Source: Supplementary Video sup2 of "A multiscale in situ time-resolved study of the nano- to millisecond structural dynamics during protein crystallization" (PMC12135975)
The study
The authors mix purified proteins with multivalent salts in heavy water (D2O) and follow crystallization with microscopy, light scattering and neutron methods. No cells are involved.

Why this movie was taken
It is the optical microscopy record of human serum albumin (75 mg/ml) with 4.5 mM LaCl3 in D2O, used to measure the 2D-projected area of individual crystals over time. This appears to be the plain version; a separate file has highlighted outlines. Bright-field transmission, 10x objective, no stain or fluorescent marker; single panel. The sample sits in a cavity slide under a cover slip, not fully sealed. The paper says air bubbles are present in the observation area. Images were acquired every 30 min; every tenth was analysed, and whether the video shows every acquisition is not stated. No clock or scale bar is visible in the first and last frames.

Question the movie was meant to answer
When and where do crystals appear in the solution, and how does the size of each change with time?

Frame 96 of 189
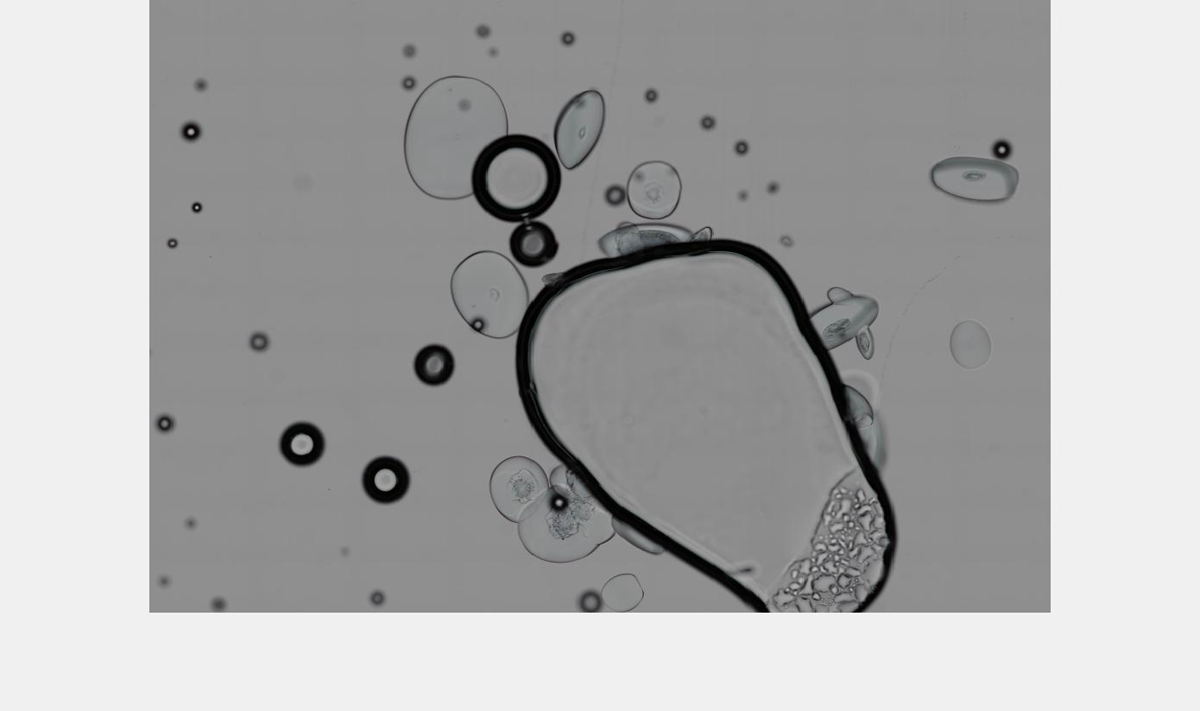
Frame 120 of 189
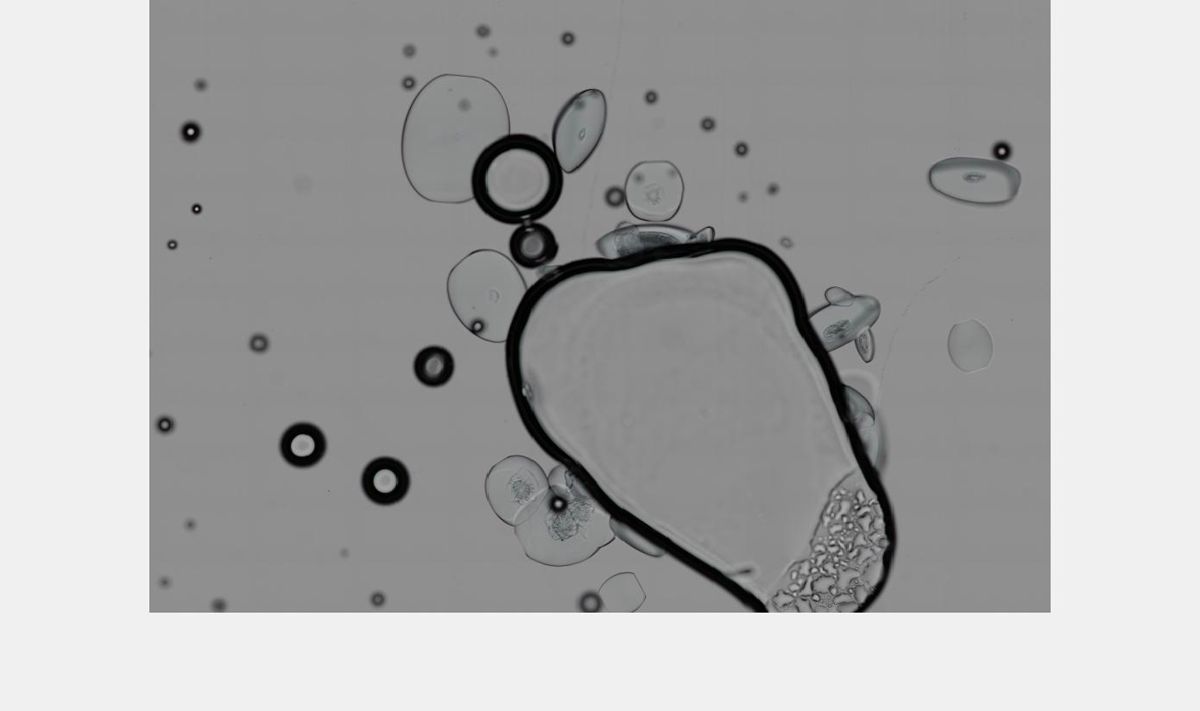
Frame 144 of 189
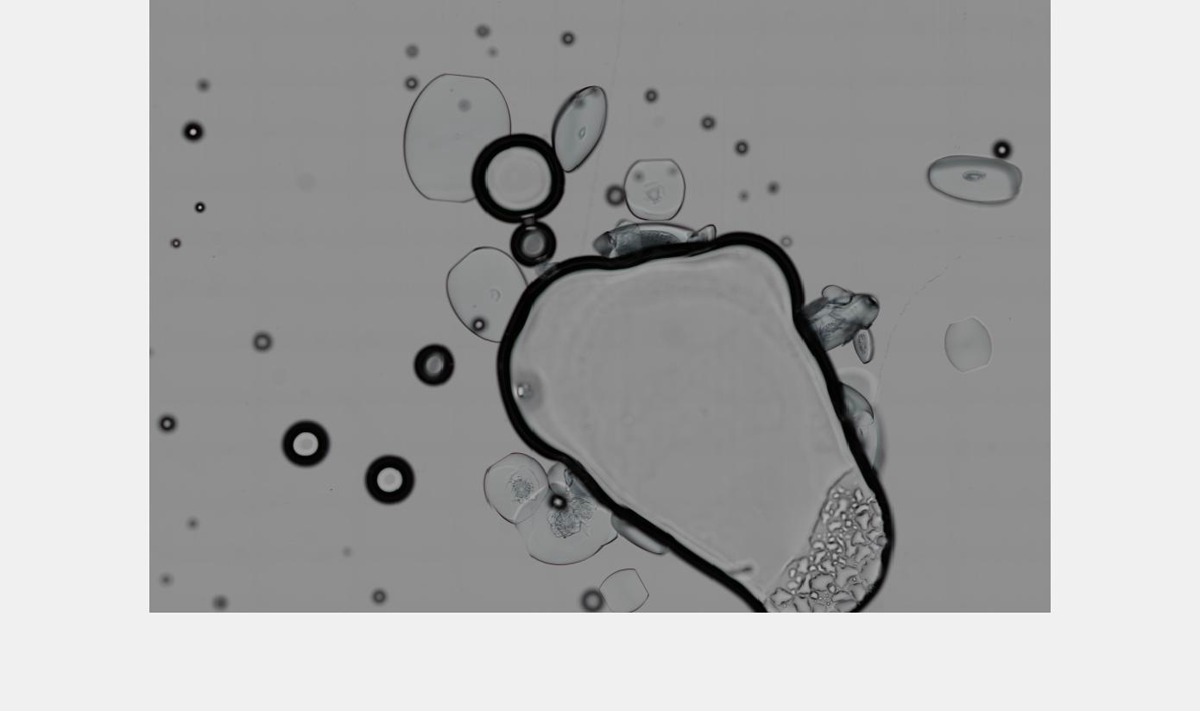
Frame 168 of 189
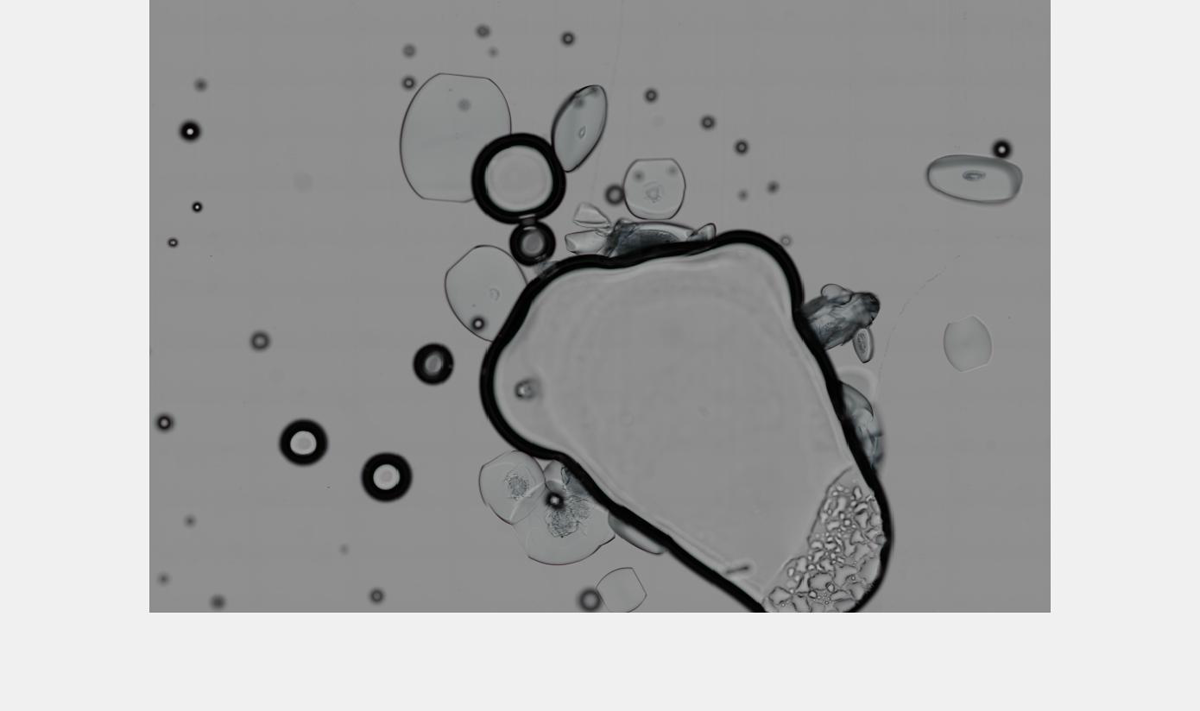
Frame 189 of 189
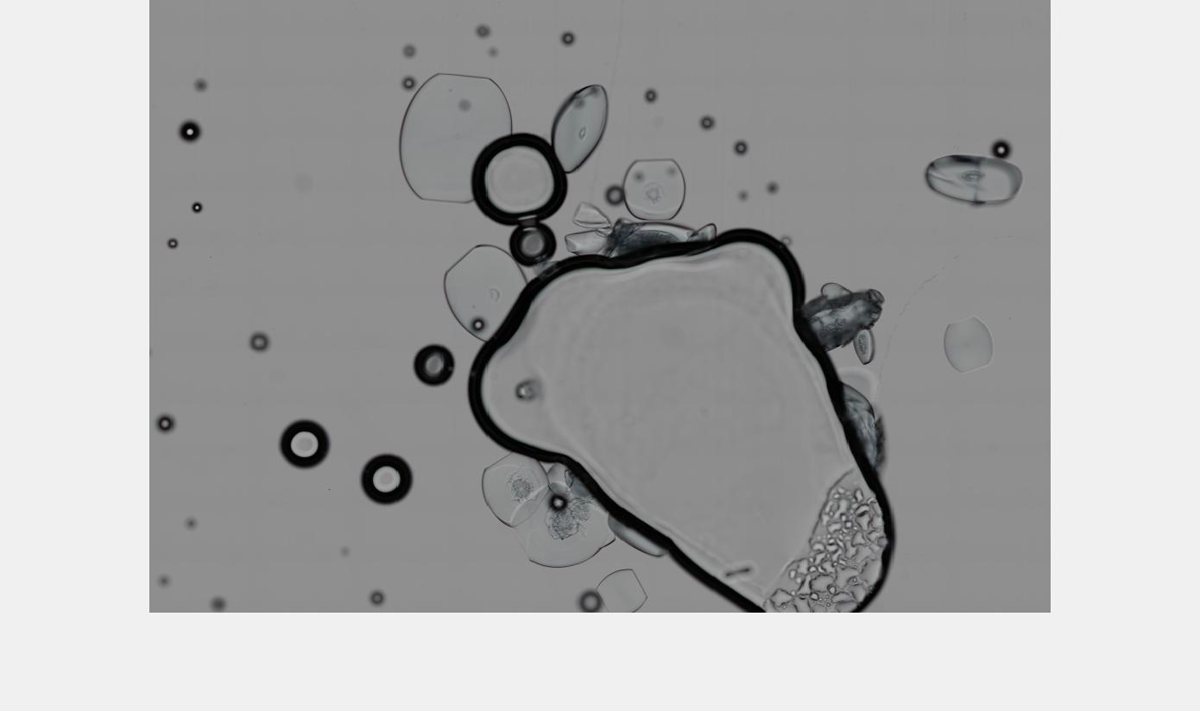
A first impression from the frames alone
A dark crystal tip breaks abruptly and is replaced by clear, displaced pieces. Frames: the left tip darkens before failure and is dark by frame 140. By frame 151 clear angular pieces lie beyond its former position toward the small bubble, then remain almost still. Their near full-size appearance after visible growth has ended makes new nucleation very unlikely. Inference: stored elastic or capillary stress drove the jump, and optical clarity returned because fissures closed, refilled with solution or separated. This looks like a delayed brittle failure with a visible precursor.

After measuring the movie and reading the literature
Protein crystal snaps, and its pieces count as crystals
A protein crystal beside an air bubble cracked at one end and, about 4.5 hours later, lost that end and gained two clear pieces between two consecutive images; the authors' outlines then follow the two pieces as separate crystals.

First, what is missing: the cause was not tested, and the pieces could not be fitted to the lost tip. Their combined area is roughly three to four times the tip's silhouette, so they must have turned over or come from depth.

The break itself is real. A human serum albumin crystal on the upper rim of a large air bubble has a clear left tip until frame 139. At frame 140 the tip is dark and a fissure separates it from the body; mean grey falls from 78.7 to 52.8. That state lasts about 4.5 h. Between 148 and 149, one 30-min step, two clear angular pieces appear beyond the old tip and the body ends in a ragged dark face. The change is 34.8 robust SD in the tip region and 2.1 in the crystal just above. The triangle's place was plain background before; later it hardly moves, though its mask area rises 7% in 20 h. New growth, drift or splicing fit poorly. The 'precursor' is itself an abrupt crack, and the body's broken end does not clear.

Cracks are seen in 7 of about 16 crystal regions inspected in two recordings, 4 of about 10 in the main film and 3 of 6 in the 4.875 mM film, all late. Thrown-out pieces occur in only 1 of the 7. Five of about 8 bubble-side crystals and 2 of about 9 others crack. The earliest cracks are at the large bubble in both films, but the numbers are too small to prove a link, and some bubble-side crystals never crack.

The bubble grows 29% in a slide that was not fully sealed. I infer slow solvent change as the likeliest stress, about 45%. Against it, most bubble growth came before the first crack in the main film, and there is no bubble jump at the break. A stage jolt may have triggered it: the image shifts at 147-148, and at 122-123 when a neighbour first cracked. The first crack at 140 had no such shift.

The paper does not describe the break, but sup3 and Fig 1a outline both pieces as separate objects. Fig 1b has a curve at zero until about 69 h and then near 0.2 mm2, and Fig 1e has two near-zero widths. I infer that these are the two pieces; the source table was not available.

The nearest paper opened reports stress cracking of cross-linked lysozyme crystals. This is a well-timed single case of a known kind. Its practical use is modest: exclude fragments from per-crystal growth statistics.

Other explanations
(a) Capillary or contact load from the bubble (first reader's idea). For: 5 of 7 cracked crystals touch a large bubble, which bulges around crystals. Against: 2 of 7 do not (upper right in main, touching a small bubble; free left in sup4). About 20% as main cause here.
(b) Growth stress released late. For: rough cores and growth zones, cracks away from the large bubble. Against: no strain measurement. About 20%.
(c) Stage jolt as trigger on a stressed crystal. For: shifts at 147-148 just before the break at 149, and at 122-123 (dy +2.6, -2.0) when the flank crystal first cracked. Against: only +0.6 px at the first crack at 140, and a jolt at 176-177 with no tip change. About 15%; it may act together with any of the above.
(d) New crystals. Against: full size in one interval while the tip is destroyed in the same frame; later area change +7%. Under 3%.
(e) Drifting or out-of-focus objects. Against: plain background at the triangle's place before, body broken in the same frame. Not excluded by outline matching. Under 4%.
(f) Splice or focus change. Against: neighbour crystal 2.1 SD while tip is 34.8 SD. Under 1%.

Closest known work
Nearest opened paper: PMC5050519, cross-linked lysozyme crystals crack and may shatter through internal stress, with crack ratio rising with growth time. Same: stress cracking of older protein crystals. Differs: induced by glutaraldehyde. Left as new: a timed, two-step, unprovoked break of 1 albumin crystal beside a bubble, and its pieces being outlined as crystals.
PMC12135975 (source, opened): event recorded and outlined, not described.
PMC4854313, PMC6126552 (openings only) and PMC3317743 (opening only): dehydration alters protein crystal lattices; not read for cracking.
Banks et al. 2024, cited by the source for the same system, was not found and may show similar cracks.

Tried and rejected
First crop and first ROI were misplaced inside the bubble; only the whole-image shifts of a check are used. Tip-position tracking was unstable. Outline matching of pieces to tip was not achieved. Event scan peaks in the lower-left pair at 145 and 176-177 showed no clear crack, and 176-177 coincides with jitter. The 'top pointed' ROI peak at 149 (19 SD) overlaps the triangle's place, so it is not a second crystal. The 'bg' ROI drop at 149 (142.7 to 141.3) also borders the triangle. My earlier date for the free sup4 crystal (by 183) was too late: a faint crack is visible by 155. Fracture searches mostly returned metals and hydrogels.

